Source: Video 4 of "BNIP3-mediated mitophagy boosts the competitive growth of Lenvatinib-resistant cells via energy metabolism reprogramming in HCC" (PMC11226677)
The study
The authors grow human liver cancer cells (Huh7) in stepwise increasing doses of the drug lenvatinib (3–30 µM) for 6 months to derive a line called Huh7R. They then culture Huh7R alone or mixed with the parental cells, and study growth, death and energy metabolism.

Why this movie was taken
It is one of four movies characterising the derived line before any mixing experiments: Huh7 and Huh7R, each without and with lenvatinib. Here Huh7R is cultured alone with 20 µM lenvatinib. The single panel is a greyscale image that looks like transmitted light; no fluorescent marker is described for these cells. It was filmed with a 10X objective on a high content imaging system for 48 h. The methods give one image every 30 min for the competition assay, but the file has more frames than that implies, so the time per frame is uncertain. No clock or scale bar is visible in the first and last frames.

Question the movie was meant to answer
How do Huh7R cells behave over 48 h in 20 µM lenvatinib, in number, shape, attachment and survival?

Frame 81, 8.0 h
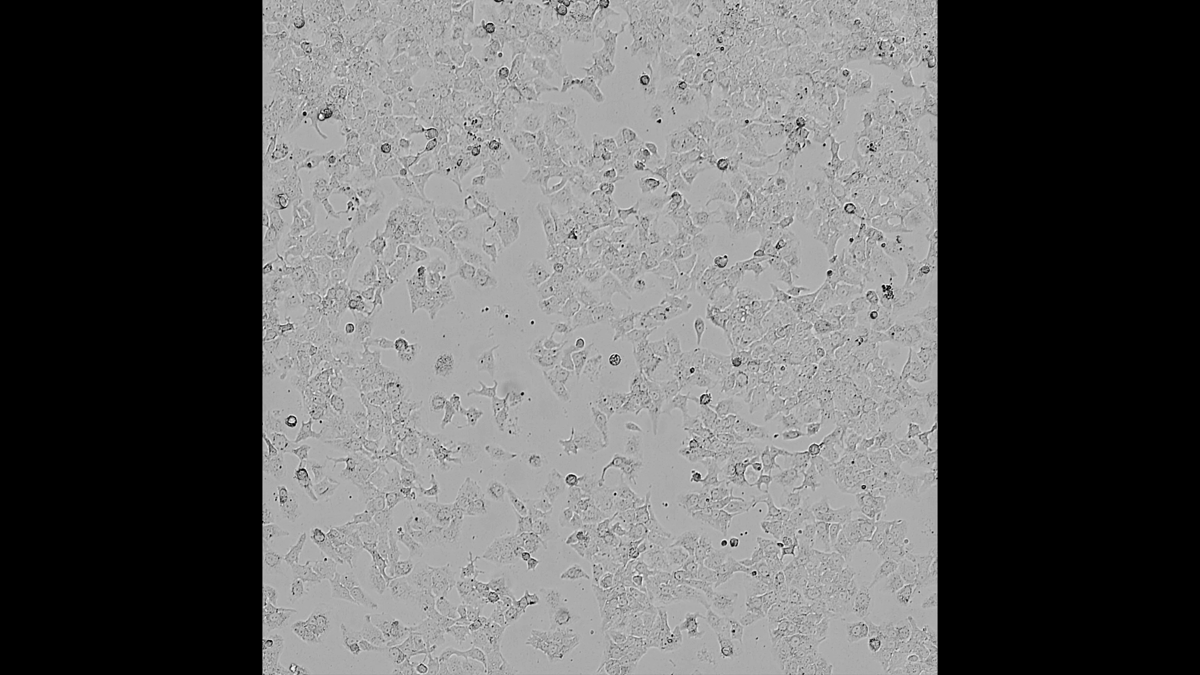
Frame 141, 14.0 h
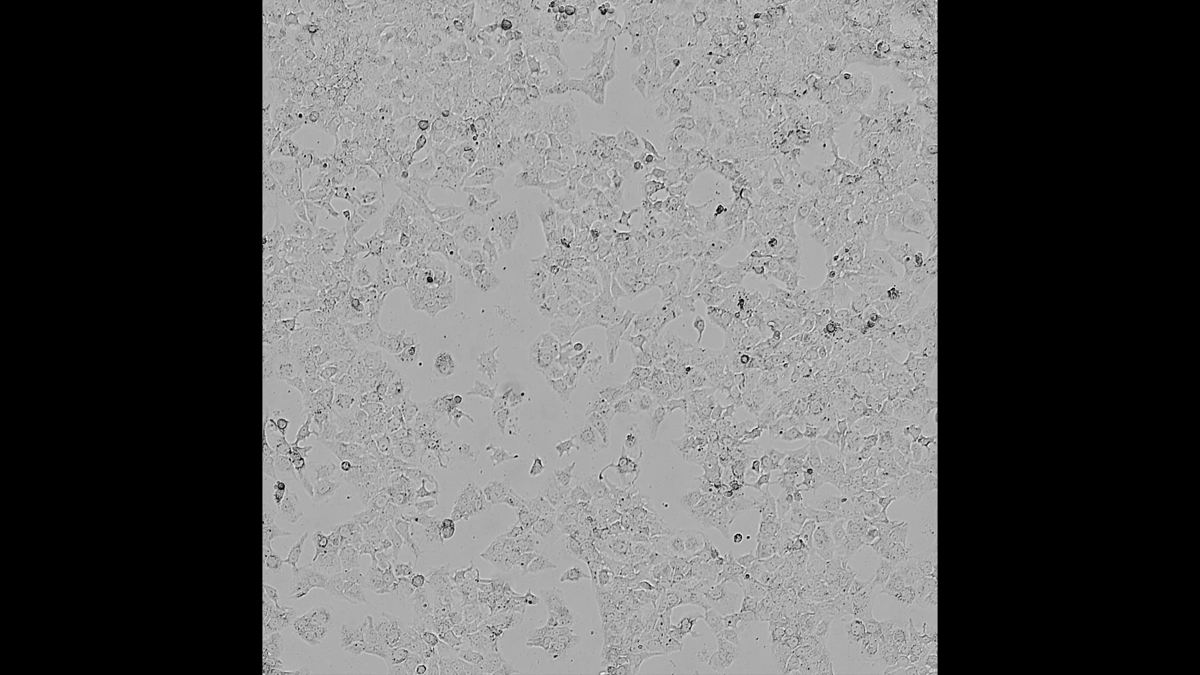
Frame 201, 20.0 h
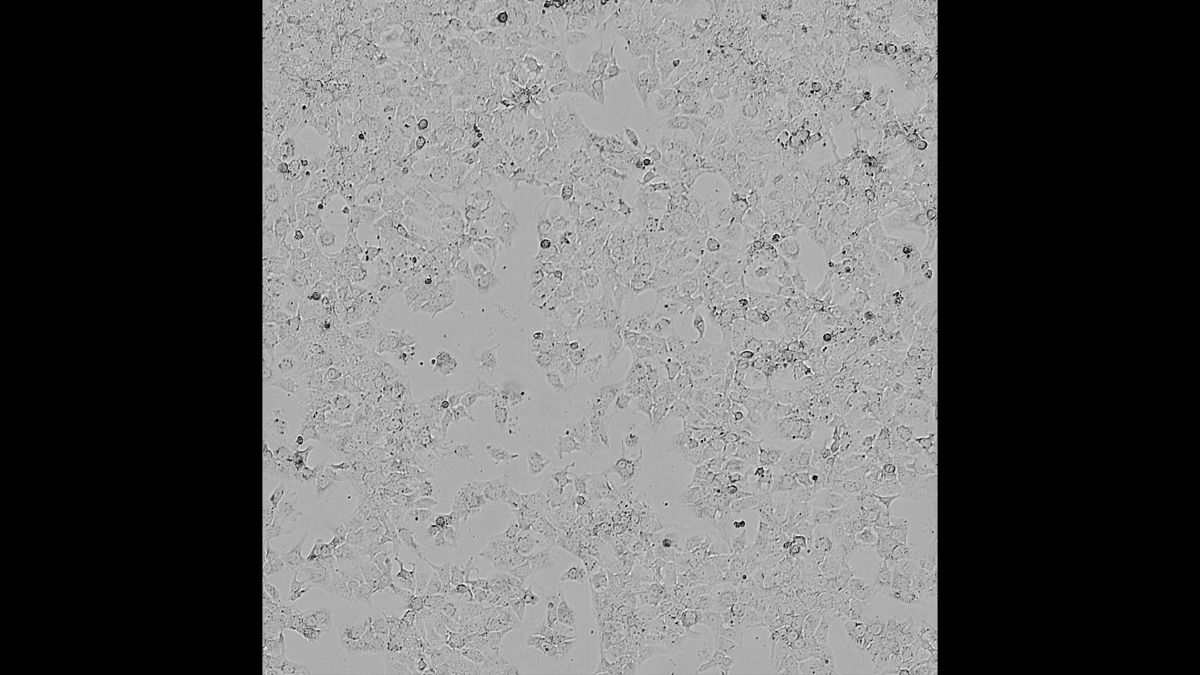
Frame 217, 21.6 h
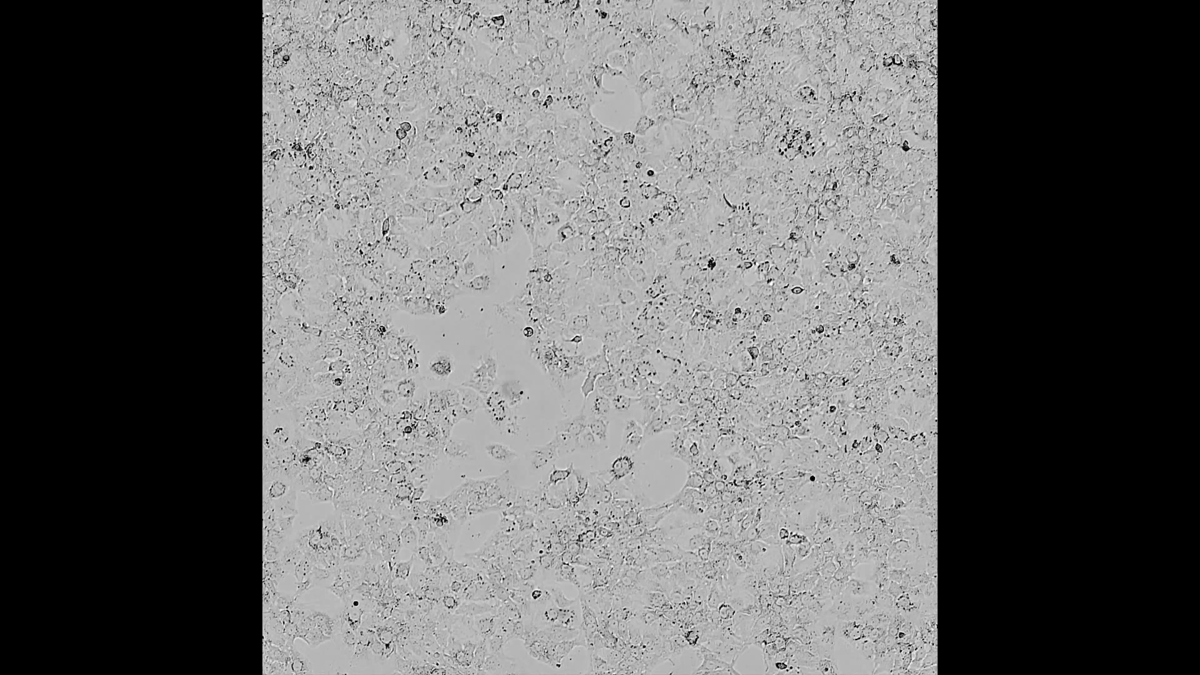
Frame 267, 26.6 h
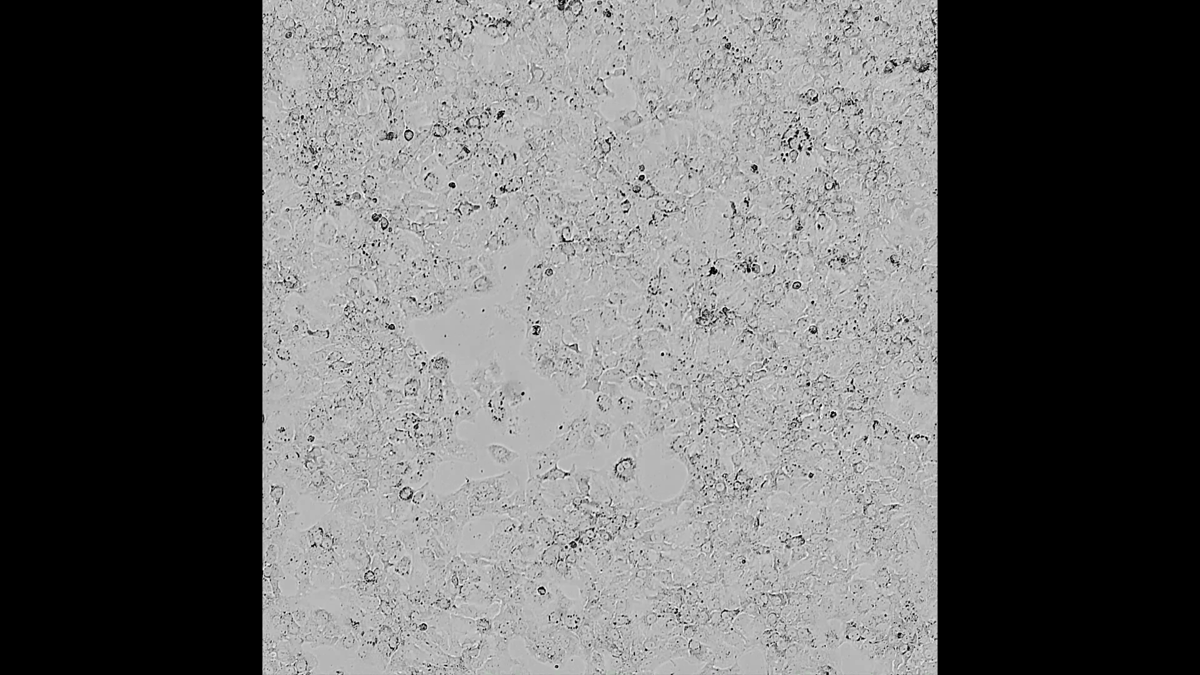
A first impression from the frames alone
Cells progressively fill with perinuclear dark granules in the drug. Seen: nuclei are clear and cytoplasm pale at 0-2 h. Dark granules become visible across the sheet before the jump and outline many nuclei by 26.6 h. The notes report little rise in untreated Huh7R and a similar perinuclear pattern in treated parental cells. Known: some other kinase inhibitors accumulate in lysosomes. Inference: drug trapping, autophagy block or lipid storage could occur even in cells that tolerate the drug, and might help them tolerate it. Contrast changed at the jump, so only the pre-jump trend is clean evidence.

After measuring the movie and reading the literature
Drug-tolerant liver cancer cells slowly turn granular
In one filmed field, liver cancer cells bred to survive lenvatinib gained about 1.75 times more dark specks over 21 hours in the drug, while two fields of the same line without drug hardly changed; what the specks are is untested, and a jump in the film exaggerates the later darkening.

The drug-cause and mechanism tests cannot be run from these films: there is one treated Huh7R field, no replicate wells and no stain under drug. The later part of the first reader's evidence also fails. Between frames 216 and 217 fixed specks become 1.3 times stronger, and the sheet rearranges as much as in twelve or more hours elsewhere. The same break is in all five movies examined, and untreated parental cells abruptly flatten there. I infer an interruption with missing time, possibly with fresh medium; the Methods passages do not mention one. The dark rings at 26.6 h therefore partly reflect the break.

What survives is the first 21 hours. Round dark spots per area of cell sheet rise from 29.5 to 48.6, and stronger spots roughly double, while coverage and fixed specks hardly change. Divided into tiles, 60 of 64 rise, 54 by more than a quarter, median 1.75-fold. Specks on open ground do not increase, which argues against precipitate. The rise starts at once rather than at 8 h. After the break, contrast-corrected counts are higher again (59 of 64 tiles), then nearly flat.

The same tile test in other movies gives medians of 1.13 and 1.04 in two untreated Huh7R fields, 1.36 in treated parental cells and 1.17 in untreated parental cells. In fully covered tiles, treated Huh7R goes from 13.4 to 24.3 and untreated Huh7R from 16.7 to 21.0 and from 14.1 to 11.9. The change separates treated from untreated better than the level does. Crowding is thus not a sufficient explanation, but cell number was not matched, and untreated parental cells also turn granular late. The claim covers this field, not most cells: the single cell I followed did not gain, and rings around nuclei were seen but not measured.

Lysosomes, autophagic bodies, lipid droplets and engulfed fragments all remain possible. Nothing supports a benefit to the cells: treated parental cells, which barely extend their covered area, are at least as granular.

The paper shows end-point stills of this experiment (Fig. S1D) and autophagy markers between culture groups (Fig. 4), but not granules under drug. The nearest paper opened shows sunitinib in lysosomes of HuH7 and other liver cancer cells. What is left as new is a modest time course in one field, a new case of a known kind. Uninterrupted imaging at equal cell number with organelle stains would settle it.

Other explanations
1. Contrast/focus. Shown at the break (x1.30). For 0-21 h, fixed-speck ratio 1.04 argues against; focus above the substrate is not excluded. As whole explanation of the pre-break rise: 0.1.
2. Crowding. For: denser starting field; untreated parental cells gain as they crowd; in the treated field late spot density follows coverage (rho 0.41). Against: at matched full coverage treated Huh7R goes 13.4 to 24.3, untreated Huh7R 16.7 to 21.0 and 14.1 to 11.9; local coverage gain does not predict the rise. Cell number per area was not counted. 0.25.
3. Death fragments, engulfed or overlying. For: large dark bodies rise 0.012 to 0.018 before the break, 0.04-0.07 after. Masked, but small fragments remain. 0.25 as main source.
4. Precipitate. Against: no increase on open ground, though that is only 3-5% of the field. 0.05.
5. Interruption, perhaps with fresh medium. For: same break in 5 of 5 movies; untreated parental cells abruptly flatten. Explains the step, not the earlier trend. Methods passages read do not mention it.
6. Lysosomal drug trapping that aids tolerance. No measurement supports it; treated parental cells, which keep about the same covered area, have higher late density (44.7 against 24.3 in fully covered tiles, only 5 parental tiles). 0.05-0.1.

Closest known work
PMC4262459 (opened, keyword passages) is the nearest: HuH7 and other liver cancer lines accumulate sunitinib in LAMP-1-positive, Oil-red-O-negative vesicles, proposed to drive resistance. Same: Huh7 background, kinase inhibitor, cytoplasmic bodies. Differs: sunitinib, stained vesicles, not a lenvatinib-selected line. Left as new: only the time course of unlabelled granules under lenvatinib in one field of a lenvatinib-selected line.
PMC9496645 (opened, keyword passages): Huh7 lenvatinib-resistant line with a morphology panel; the passages mention no granules, vacuoles, lipid or lysosomes; its figure was not viewed.
Abstracts only: PMC6921012 (questions whether lysosomal trapping of such drugs causes resistance), PMC4359223, PMC7066197, PMC12644697 (lipid metabolism and lenvatinib resistance).
The searches match titles and abstracts only.

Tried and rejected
- Simple dark-minimum count: same slope in treated and untreated parental cells (1.34, 1.27 per h), so by that measure no drug effect in parental cells; it counts spiky processes, hence the isotropy filter.
- Darkest debris as contrast standard: saturated.
- Raw post-break values: x1.3 contrast.
- Contrast correction for Video 8: no usable fixed specks (field shifted 2 px; failed), so its post-break rise 12.8 to 18.9 is uncorrected and may be contrast or biology; it counts neither way.
- Single cell: n=1, no clear trend.
- Automatic per-nucleus ring measurement: not attempted at this resolution.

